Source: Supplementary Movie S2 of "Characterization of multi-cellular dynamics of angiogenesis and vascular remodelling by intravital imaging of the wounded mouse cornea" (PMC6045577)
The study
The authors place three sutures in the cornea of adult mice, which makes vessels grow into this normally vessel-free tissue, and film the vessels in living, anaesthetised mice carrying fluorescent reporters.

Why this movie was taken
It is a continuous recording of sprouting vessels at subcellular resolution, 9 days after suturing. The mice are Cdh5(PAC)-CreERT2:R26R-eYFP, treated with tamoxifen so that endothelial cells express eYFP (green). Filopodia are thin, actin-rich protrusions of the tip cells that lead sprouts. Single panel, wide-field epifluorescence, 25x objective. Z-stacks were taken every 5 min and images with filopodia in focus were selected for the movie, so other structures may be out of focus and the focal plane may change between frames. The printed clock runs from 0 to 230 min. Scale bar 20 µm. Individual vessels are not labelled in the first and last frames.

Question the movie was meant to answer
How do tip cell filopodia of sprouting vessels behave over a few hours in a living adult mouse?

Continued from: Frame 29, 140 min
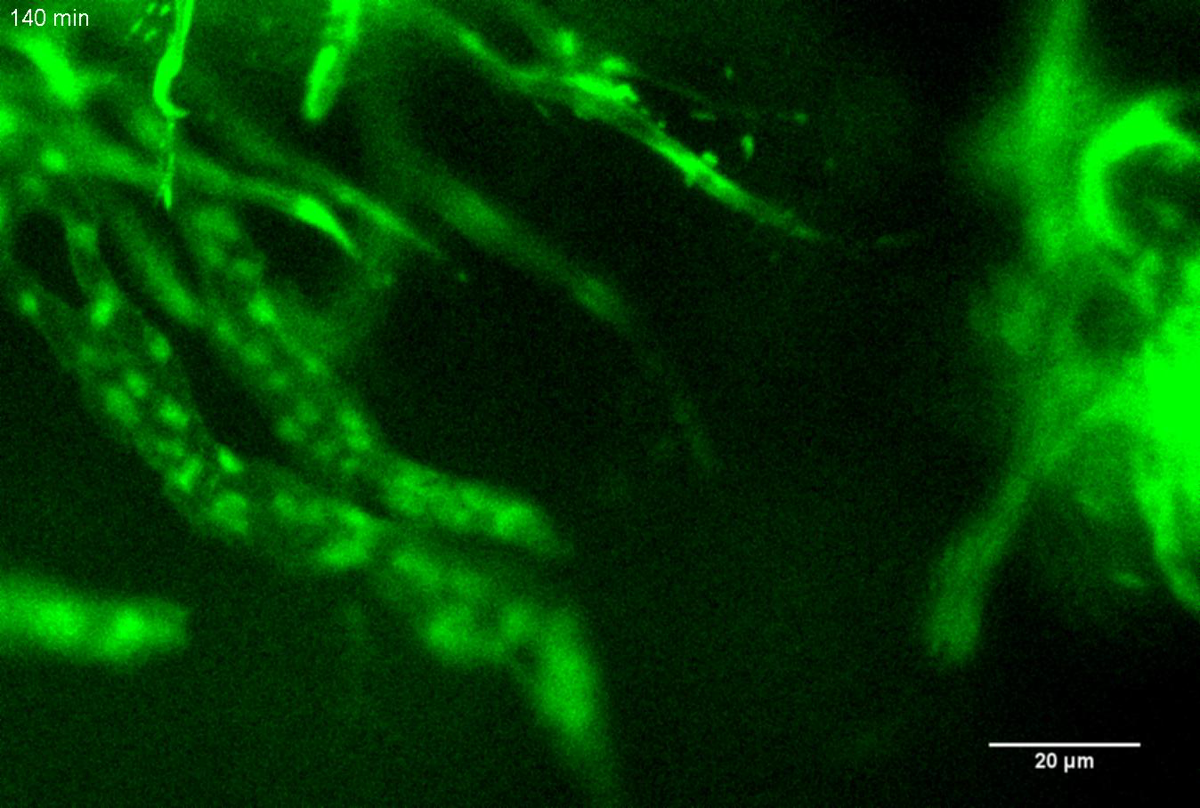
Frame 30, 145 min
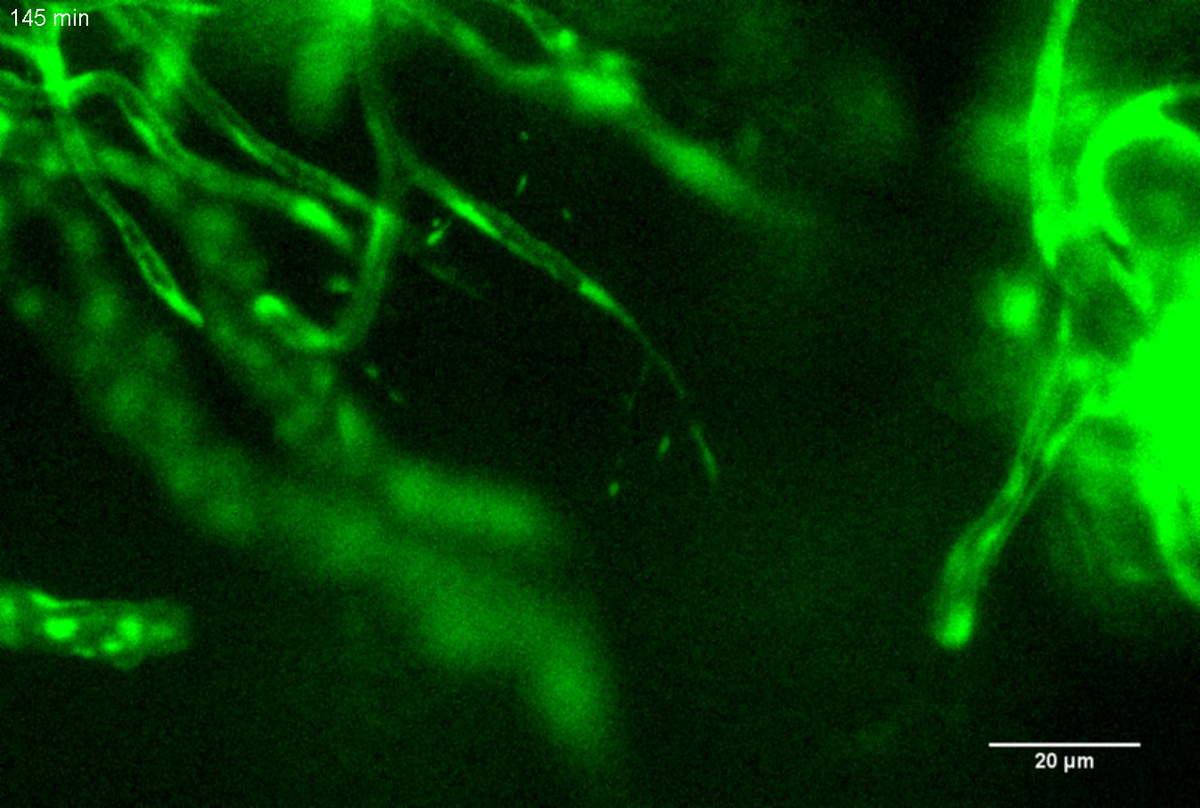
The tip cell has lengthened its formerly short filopodium to nearly 19 µm without moving its solid front. The bright bead that marked this arm's old end, in place since the start, is gone although the shaft leading to it is in focus; instead a bright segment occupies the stretch from about 12 to 19 µm. The contents of the old end have probably moved out into the new extension, which makes tilt alone a poor explanation. The arm has almost doubled its reach in about 20 min, as the other arm did at the start. The long arm shows as a faint stub with its end spot still near 20 µm, so its shaft is too thin or too out of focus to follow. The elongated spot between the two arms, the probable side branch, keeps its place.

Beyond the curved vessel, the slender neighbour's lumen-like paired walls give way to short streaks aligned with its path, supporting filopodia crossing rather than fusion.

At the opposite mass, the strand reappears between the pointed vessel end and the narrow sprout's base, so the endothelial bridge probably persisted. Vessel layout is otherwise unchanged.

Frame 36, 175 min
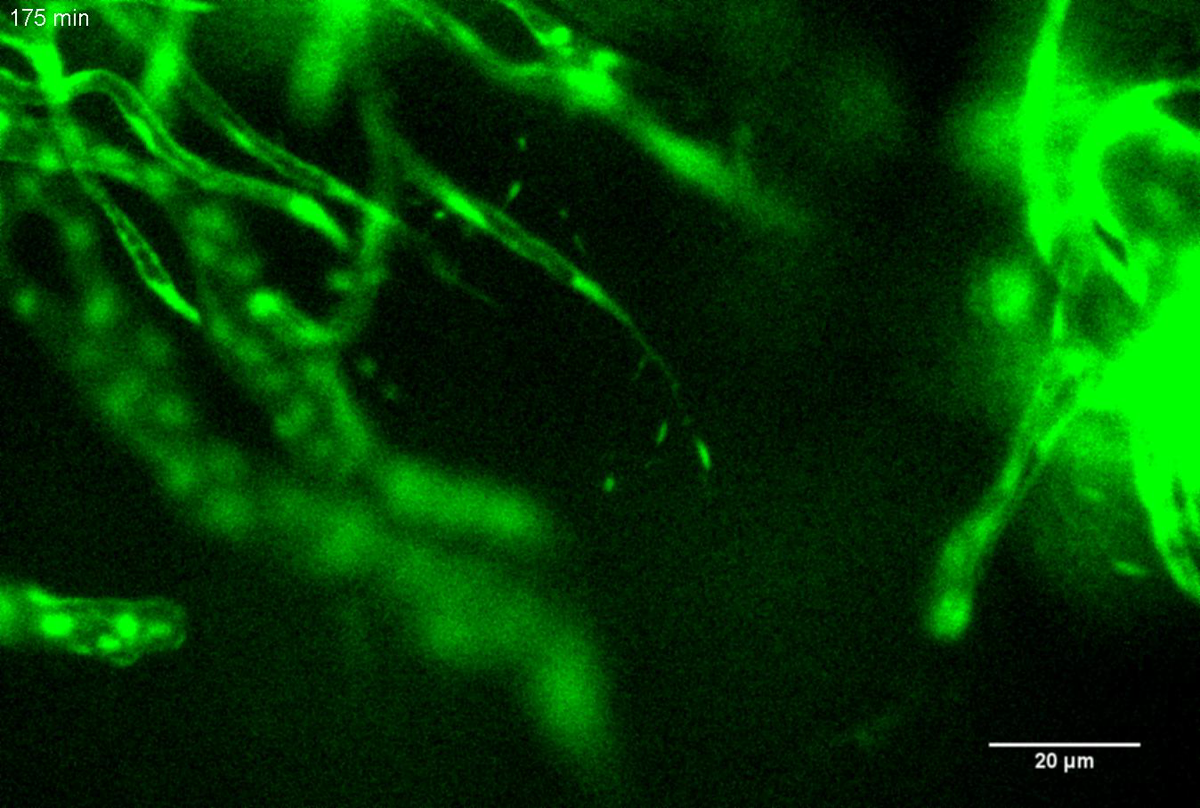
The tip cell has settled into maintaining its two main filopodia, and its solid front does not advance. The formerly short arm's bright end segment rounds up into a brighter bead ending about 17 µm from the fork, but a faint trace continues to about 20 µm, so its contents are pooling and the filopodium has not shortened. The long arm's end spot stays in place. The elongated bead on the side branch slides about 1 µm back toward the arm, most of it after 160 min, so this branch behaves differently from the two anchored ends.

Beyond the curved vessel, the slender neighbour's hair-thin process forms a nearly continuous line that ends about 4 µm farther than at 145 min in a similar plane. This filopodium is probably still growing, at roughly 0.13 µm/min, and crosses without visibly fusing. Bright bodies inside the blunt vessel end keep their positions, so they are more likely endothelial nuclei or thick cell regions than circulating cells.

At the opposite mass, the strand persists throughout. The narrow sprout and nearby rounded body shift together by 1–2 µm, consistent with drift rather than retraction.

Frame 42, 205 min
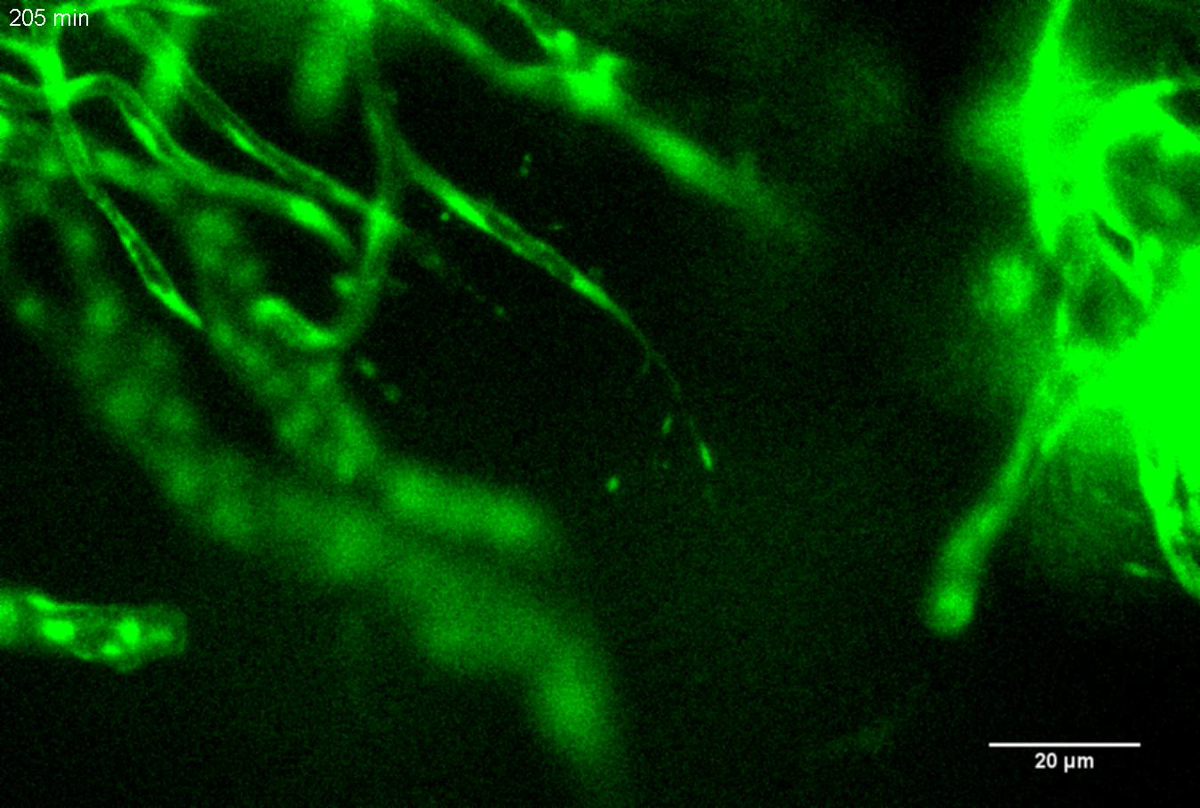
The tip cell continues to maintain its fork without migrating, while its side branch pulls back. Both main filopodial ends move less than 1 µm, about as much as the tissue drifts, and the solid front stays in place. The formerly short arm now shows a thin line running into its end bead, with a faint trace still beyond. The middle bead, which lies on that arm's side branch, dims and slides about another 1.3 µm toward the arm. Its steady approach through changes of focus favours slow retraction or rearward flow over a focus effect. A small new spot appears beyond it by 200 min, perhaps a fresh fine process from this branch or from the long arm's end.

Small spots beside the sprout behave differently: an elongated one at 175 min is gone by 205 min, and others sit in new places. They may be short-lived side filopodia cut by the focal plane, or drifting labelled fragments.

The slender neighbour's process breaks into dots but its far end keeps its reach, so it has not retracted. Bodies in the blunt vessel stay put, further evidence against circulating cells, and the strand at the opposite mass fades and returns, consistent with a lasting bridge.

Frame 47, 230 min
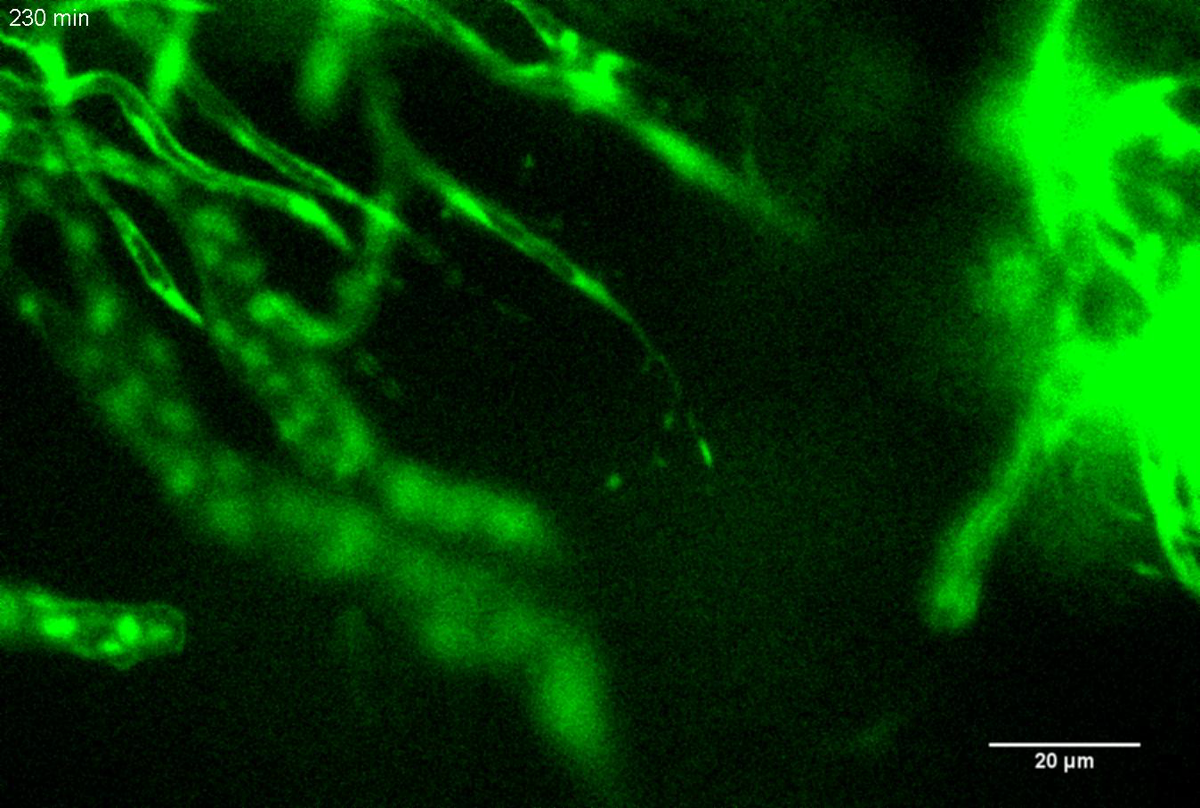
The tip cell ends the recording still holding its fork, without migrating. The image stamped 230 min repeats the 220 min view exactly, so the last fresh evidence is at 225 min: both main filopodial ends are still within about 0.5 µm of their 205 min positions and the solid front has not advanced. The side-branch bead dims and has nearly stopped after slipping some 3 µm toward its arm since 125 min. Over nearly four hours this cell extended one arm at the start and the other between about 125 and 145 min, then maintained both. Long-lived adhesion to matrix would explain the holding, though only eYFP-filled shape is visible.

Beyond the curved vessel, faint streaks of the slender neighbour's process reach about 3 µm farther than at 205 min, and its pointed front stays sharp while the curve blurs, so the two lie at different depths. This further supports a crossing rather than fusion. The larger sprout shows a side spike several micrometres long, but a blurred version was already there, so this is probably refocusing.

At the opposite mass, the strand is visible at 220 min and blurs with its surroundings at 225 min; this gives no sign that the probable bridge has broken.

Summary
Injury draws vessels into the normally avascular cornea. Tip cells probe the matrix with filopodia, while endothelial cells behind them build the tube. In this field, sprouts with pointed, process-bearing fronts lie beside wide, blunt vessels. The clearest tip cell began with a fork of two processes, each about 10 µm long. One arm grew to nearly 19 µm in 25 min, about 5 µm of it in the first 5 min, and showed an end near 20 µm from 95 min on. The other held near 10 µm for two hours, apart from a side branch visible from 5–10 min that made a V by 95 min; it then extended to nearly 19 µm between about 125 and 145 min. Both ends were then held, but swellings on the long arm and the side branch moved back toward the cell. The solid front never measurably advanced. Paired walls behind it suggest a lumen close to the tip. Probable filopodia from a slender neighbour crossed a curved vessel without clear fusion. The narrow sprout on the opposite side and its neighbouring rounded body shifted in the same direction by about 6–7.5 µm, so this was mostly tissue drift rather than retraction.

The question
The movie answers this in part. In the clearest tip cell, filopodia extended in short bursts of 20–25 min, averaging about 0.4 µm/min, branched, and were then held for an hour or more while the cell did not migrate. The 0 and 30 min frames show the first burst, 95 min the V, 135 and 145 min the second burst, and 145 and 220 min persistence. Tilt through the focal plane may add to either burst, but in the second the old end bead vanished as the new segment filled, which favours real growth. Rates are approximate, and intermittently visible shafts leave lifetimes uncertain. The view stamped 120 min matches 95 min and is probably out of sequence, and 230 min repeats 220 min, so neither counts as independent evidence. One well-resolved cell cannot represent all sprouts.

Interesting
1. Swellings slide back along the long arm at about 0.1 µm/min (35–130 min) while its end stays put, and one on the side branch does so more slowly (125–225 min). The movement is well supported; its cause is not. Actin flow in HeLa filopodia is over 20 times faster [PMC2518865]. Lifeact and a membrane label imaged together would separate actin flow, membrane flow and retraction of a branch.

2. The slender neighbour passes the curved vessel, and streaks beyond it reach progressively farther from about 80 to 225 min. Contact may not be enough for anastomosis, or the two may lie at different depths. Crossing is fairly likely, and slow extension probable, though focus contributes. Full z-stacks with mosaic membrane and VE-cadherin labels would separate filopodia, fragments and true junctions.

3. A fine strand at the opposite mass spans a vessel gap from 0 min and is still seen at 220 min. It could be a forming connection or a regressing one. Its persistence is likely; its identity is uncertain. Collagen IV staining, to reveal empty basement-membrane sleeves, plus perfusion dye and imaging over days would distinguish these.

4. Paired walls run close to the solid tip (0, 60, 220 min), suggesting that a lumen forms without waiting for forward migration. Confidence is moderate, because eYFP does not mark the lumen. An intravascular dye with a luminal marker such as podocalyxin would test for an open, perfused tube.

